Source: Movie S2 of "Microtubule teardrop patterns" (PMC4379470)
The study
The authors polymerise microtubules in vitro from purified porcine brain tubulin, with microtubule-associated proteins removed and no motor proteins added. They place a droplet between a slide and a coverglass, making a liquid layer about 5 µm thick, and study how the dense, initially parallel bundles behave under the hydrodynamic flow this produces.

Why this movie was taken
It is the later of two recordings used to follow the bundles over time, covering 12–13 min after the sample was set between the glasses (the other covers 5–6 min). It is a single panel of fluorescence at about 25°C. Brightness comes from rhodamine-labelled tubulin, a small fraction (0.5:99.5) mixed with unlabelled tubulin, so brighter areas hold more microtubules. Tubulin is presumably about 400 µM, the high concentration, but this is not stated for this movie. Playback is stated as 10 times actual speed and the field as an 800 µm square, although this file is 320 by 240 pixels. No clock or scale bar is printed.

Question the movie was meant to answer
How do the shape, position and movement of the microtubule bundles change, if at all, during this later minute of flow?

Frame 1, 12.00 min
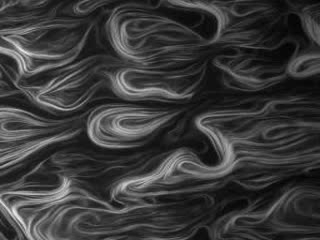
Tubulin dimers have assembled, with GTP presumably supplied, into microtubules crowded enough to lie side by side as bundles. With MAPs removed and no motors added, nothing should crosslink the filaments specifically or slide them by spending ATP. Alignment probably comes from crowding, excluded volume and weak attractions between filaments. A single microtubule is stiff, typically with a persistence length of millimetres in other work, so tight bends imply sustained load, most simply drag from liquid moving through the thin layer. Growth under confinement can also buckle bundles, and dynamic ends could remodel them. The experiment asks whether flow keeps deforming the bundles at this later time or whether they have settled.

At 12 min the initially parallel array is already strongly folded. Bundles curve into hairpins, nested teardrop loops and a sharp S-bend, while many strands still share one long axis. Several loops have rounded ends facing the same way and tapered tails opposite, suggesting directional shear, though one frame cannot establish motion. Rhodamine-tubulin is concentrated in the folds, where filaments are packed or layered, and sparse in the gaps between them. Neighbouring strands stay roughly parallel around bends, so local alignment has survived the large-scale folding. Each visible strand probably contains many microtubules.

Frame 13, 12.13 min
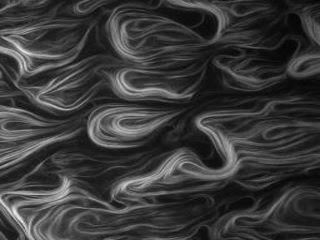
Flow is probably still loading the bundles, but unevenly: most of the folded network holds its shape over these 8 seconds while a few bends yield. The S-bend's lower curve creeps roughly 12 µm toward the side where the loops' tapered tails point and about 8 µm sideways, away from the upper corner, if the stated field size holds. Its upper hairpin corner and the small inner hairpin beside it barely move, so the bend deepens on a slant and the tubulin-poor pocket inside it widens. A faint strand in that pocket drifts the same way, and a faint hairpin comes in at the left edge with its rounded end leading, travelling about 35 µm, several times faster than the bend.

This shared direction fits liquid drag bowing bundles between better-held points, perhaps where they entangle or touch the glass, while carrying looser strands along. Growth-driven buckling remains possible. Strands in the moving bend stay side by side, so they seem to move as a coupled sheet. The nested teardrop loops hardly change, suggesting slower local flow or firmer holding there.

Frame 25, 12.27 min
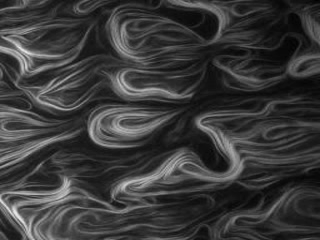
Flow keeps loading the network, and the thinner strands move furthest. The S-bend's lower curve bows steadily another 12 µm or so toward the tapered-tail side and about 8 µm sideways, with no sign of settling, while its upper corner and the inner hairpin stay nearly fixed. The faint hairpin beside the left edge advances about 40 µm the same way, and sparse strands near the right side and lower right shift less, also in that direction.

Very faint specks of tubulin, probably small loose bundles, race along the tubulin-poor gap beside the teardrop at about 20 µm/s, again toward the tapered-tail side. They serve as rough tracers and suggest that liquid runs far faster through the gaps than the bend moves, about 1.5–2 µm/s. This favours flow over local growth buckling, without excluding growth.

With both neighbouring folds held, the bowing bundle follows a longer path. Microtubules barely stretch, so the extra length probably comes from slack or from filaments sliding past one another, as expected without specific crosslinkers. The teardrop loops still hold, so displacement remains local.

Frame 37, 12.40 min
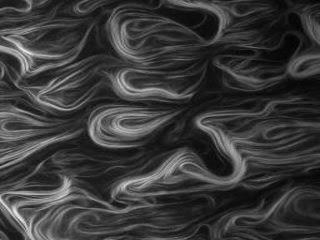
Flow is still bowing the weaker parts of the network, and there is no sign of reversal or elastic recoil. The S-bend's lower curve advances roughly another 10 µm toward the tapered-tail side and about 12 µm sideways, so its motion is turning more oblique. Its upper corner and inner hairpin stay held, and its strands remain side by side.

Sparse strands again move further. A thin hairpin near the right side lengthens by about 20 µm, and another at the upper left advances about 17 µm with its rounded end leading. The faint hairpin from the left edge reaches the neighbouring dense fold and squeezes into the narrow gap beside it. Its tip travels about 40 µm, thinning and dimming as it goes, so it appears to be drawn past the fold rather than captured by it.

The faint strand in the S-bend's pocket nears the advancing wall, and a second faint curved strand follows it in from the teardrop side, moving a few times faster than the wall. Liquid is therefore probably entering the pocket and pushing on that wall from inside. The teardrop loops remain almost unchanged.

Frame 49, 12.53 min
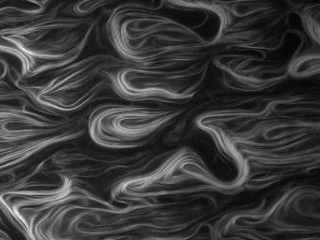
Flow still bends the network at a similar, slow pace, with no recoil, and the thinnest bundles keep yielding most. The S-bend's lower curve advances about 10 µm toward the tapered-tail side and sags about as far sideways, while its upper corner and inner hairpin remain held. The tubulin-poor pocket therefore deepens, and the second faint strand inside it keeps moving toward the wall.

The thin hairpin near the right side lengthens by about 17 µm and the one at the upper left by about 30 µm, both with rounded ends leading. The hairpin that squeezed beside the left fold travels on through that gap by about 50 µm, which confirms that it slipped past. A faint new hairpin enters at the left edge at more than 10 µm/s, pointing the same way, so liquid probably keeps carrying slack strands in from outside the field.

The short strands just ahead of the S-bend stay where they are and the bend closes on their near ends. They are probably held, by entanglement or by contact with the glass, and liquid displaced by the bend does not visibly carry them. The dense teardrop loops still hold.

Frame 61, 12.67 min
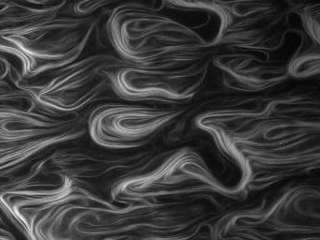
Flow keeps bowing the network at about the same slow pace, with the S-bend's motion turning further sideways. Its lower curve advances about 10 µm toward the tapered-tail side while sagging roughly 15 µm sideways, away from the held upper corner. The tubulin-poor pocket therefore elongates along a slant.

The bend's sparse outermost strands are swept round its lower end into a small point, and the near ends of the short strands ahead are pressed by the bend while their far ends stay in place. So the bend deforms held neighbours where it touches them, and weakly bound outer strands can begin to part from the coupled sheet, probably because attraction between filaments is nonspecific.

Thin bundles still travel furthest. The faint hairpin at the left edge covers about 90 µm in under 7 seconds, then is caught against a brighter slanting strand and flattens along it, so a single strand in its way can stop a loop that the flow carries freely. The upper-left hairpin advances about 55 µm, the one near the right side slows to under 10 µm, and the hairpin that passed the left fold moves on toward the teardrop. The dense teardrop loops remain almost unchanged, so flow or anchorage still differs greatly between neighbouring regions.

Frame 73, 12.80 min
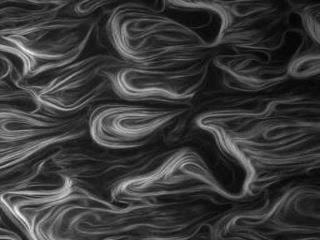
Flow is still bowing the network, and the S-bend's leading curve is now sharpening into a corner. The bend gains roughly another 10 µm toward the tapered-tail side and about 17 µm sideways, its largest sag so far. The stretch of wall facing the short strands slows while the corner and the lower end continue, so the held strands probably act as an obstacle that the bundle bulges around. The lower limb also straightens toward the held inner hairpin as it is drawn out, with slack or sliding between filaments still supplying length.

The brightest of the outer strands that formed a point press into the near ends of the short strands. From beneath them a fainter strand is drawn on ahead by about 30 µm along the gap, so part of the bend's loose outer layer is being stripped away by the flow. A faint strand inside the pocket nears its advancing wall, again consistent with liquid pushing from within.

A second faint hairpin from the left edge slips past the slanting strand that caught the first and covers about 140 µm, while a denser loop higher on that edge creeps under 10 µm. The upper-left hairpin's rounded tip is no longer visible, and the one near the right side has almost stopped. The dense teardrop loops still hold.

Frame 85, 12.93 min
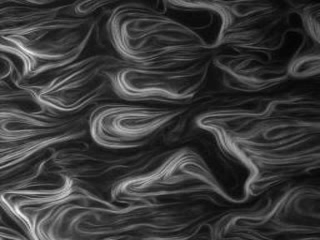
Flow is still loading the network, and the held strands ahead of the S-bend now clearly obstruct it. The bend's corner moves roughly 8 µm further toward the tapered-tail side and its lower end sags about 12 µm sideways, while the wall between them advances only 2–3 µm and kinks inward where the short strands press against it. Those strands stay in place, so the bundle bulges on either side of them. The lower end also rounds again, as expected if this limb still has slack and is not drawn taut along its whole length.

Sparse strands keep responding fastest. The second faint hairpin from the left edge emerges beyond the straight bundles below the teardrop's blunt end, its tip covering about 70 µm. A third follows as a small hook, travelling about 100 µm, and another slips past the teardrop's tail, all heading the same way. Repeated arrivals along the same gap suggest that the flow path is steady and that dense folds set its course.

A faint strand inside the pocket remains distinct a little behind the wall and slows as it approaches, probably because liquid slows against that barrier. The upper corner, inner hairpin and dense loops hold, without recoil.

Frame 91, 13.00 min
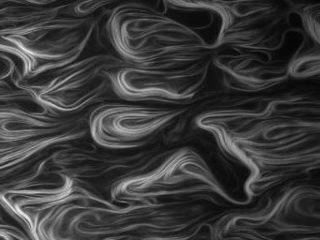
Flow is still deforming the bundles as the recording ends, so the network has not settled by 13 min. In about 4 seconds, half the usual interval, the S-bend's corner advances only about 3–5 µm toward the tapered-tail side, while its lower end moves about 8 µm that way and 5 µm sideways. The kink between them persists, which fits the short strands ahead still obstructing that stretch. Without recoil, the folding looks like slow, viscous yielding, with filaments probably slipping past one another.

The sparse strands still move fastest. The faint hairpin below the teardrop's blunt end carries its rounded tip about 25–30 µm further, and the small hook behind it runs about 45 µm, flattening as it is drawn out along the gap. Strands at the left edge creep the same way, and a denser bundle is moving in at the lower left corner, so packed filaments as well as loose ones are still being displaced.

The teardrop loops, upper corner and inner hairpin barely move. Over this minute, then, drag mostly reshaped yielding bends and carried sparse strands, while dense folds persisted. Passive flow can explain this, though growth is not excluded.

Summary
Tubulin has assembled into crowded microtubules that lie side by side as bundles. With no motors or MAPs, crowding and weak attraction probably align them, and drag from liquid in the thin layer is the likeliest load. By 12.00 min the array is already folded. Over the minute, an S-shaped bundle bows toward the loops' tapered-tail side by about 65–75 µm, a little over 1 µm/s, and sags sideways by about 90 µm. Its motion is oblique from the start and turns more sideways with time. Its upper corner and inner hairpin stay nearly fixed, so the tubulin-poor pocket deepens. Thin hairpins move the same way at several µm/s to over 10 µm/s, and faint specks run through the gaps at about 20–25 µm/s. Some hairpins slip past dense folds; one is caught on a strand in its path. The short strands ahead of the bend stay in place, and from about 12.67 the bend presses on their near ends, cornering and then kinking against them. Dense loops persist, although the central teardrop's blunt end creeps about 8 µm. No recoil appears, which fits viscous yielding with filaments slipping. Growth-driven buckling is not excluded.

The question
The bundles still change between 12 and 13 min, but unevenly. The S-bend's shape changes most: a rounded curve at 12.00, deeper at 12.27 and 12.53, cornered at 12.80 and kinked at 13.00. Sparse hairpins at the left edge, upper left and right side shift in the same direction, though the right one nearly stops by 12.80. Most dense folds keep their shape and move less than about 10 µm. The movie answers clearly what changes. It supports flow as the cause, because loose specks and hairpins at many sites nearly all travel the same way, but they trace the liquid only roughly and there is no flow-free control. Distances rely on the stated field size, which does not match the rectangular file. The companion recording at 5–6 min shows average bundle motion roughly seven to ten times faster, so movement has probably slowed, although the two fields differ and only one of each was compared.

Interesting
1. The S-bend's path between its held folds lengthens from about 250 to about 460 µm, while its lower limb becomes thinner and dimmer. Microtubules cannot stretch that much, so filaments may slide apart, or slack may feed in. Fairly sure of the lengthening, less of sliding. Test: photobleach stripes across the bundle and watch whether they shear or separate.

2. Moving hairpins lead with rounded ends, whereas the dense teardrop has its blunt end facing the opposite way and its tail pointing along the motion. It may be draped around a held point, or left from an earlier flow. The authors' supplement describes microtubules fixed to the glass in contact with free-flowing ones, which would provide such points. Low confidence. Test: film from loading, reverse the flow, and image in depth for glass contacts, with passivated glass as a comparison.

3. Faint specks in the gaps move more than ten times faster than the bend, yet the short strands ahead of it stay still and kink it. Dense or anchored bundles may therefore channel the liquid and block their neighbours. Moderately sure of the association. Test: add tracer beads to map flow, and cut the short strands with a laser.

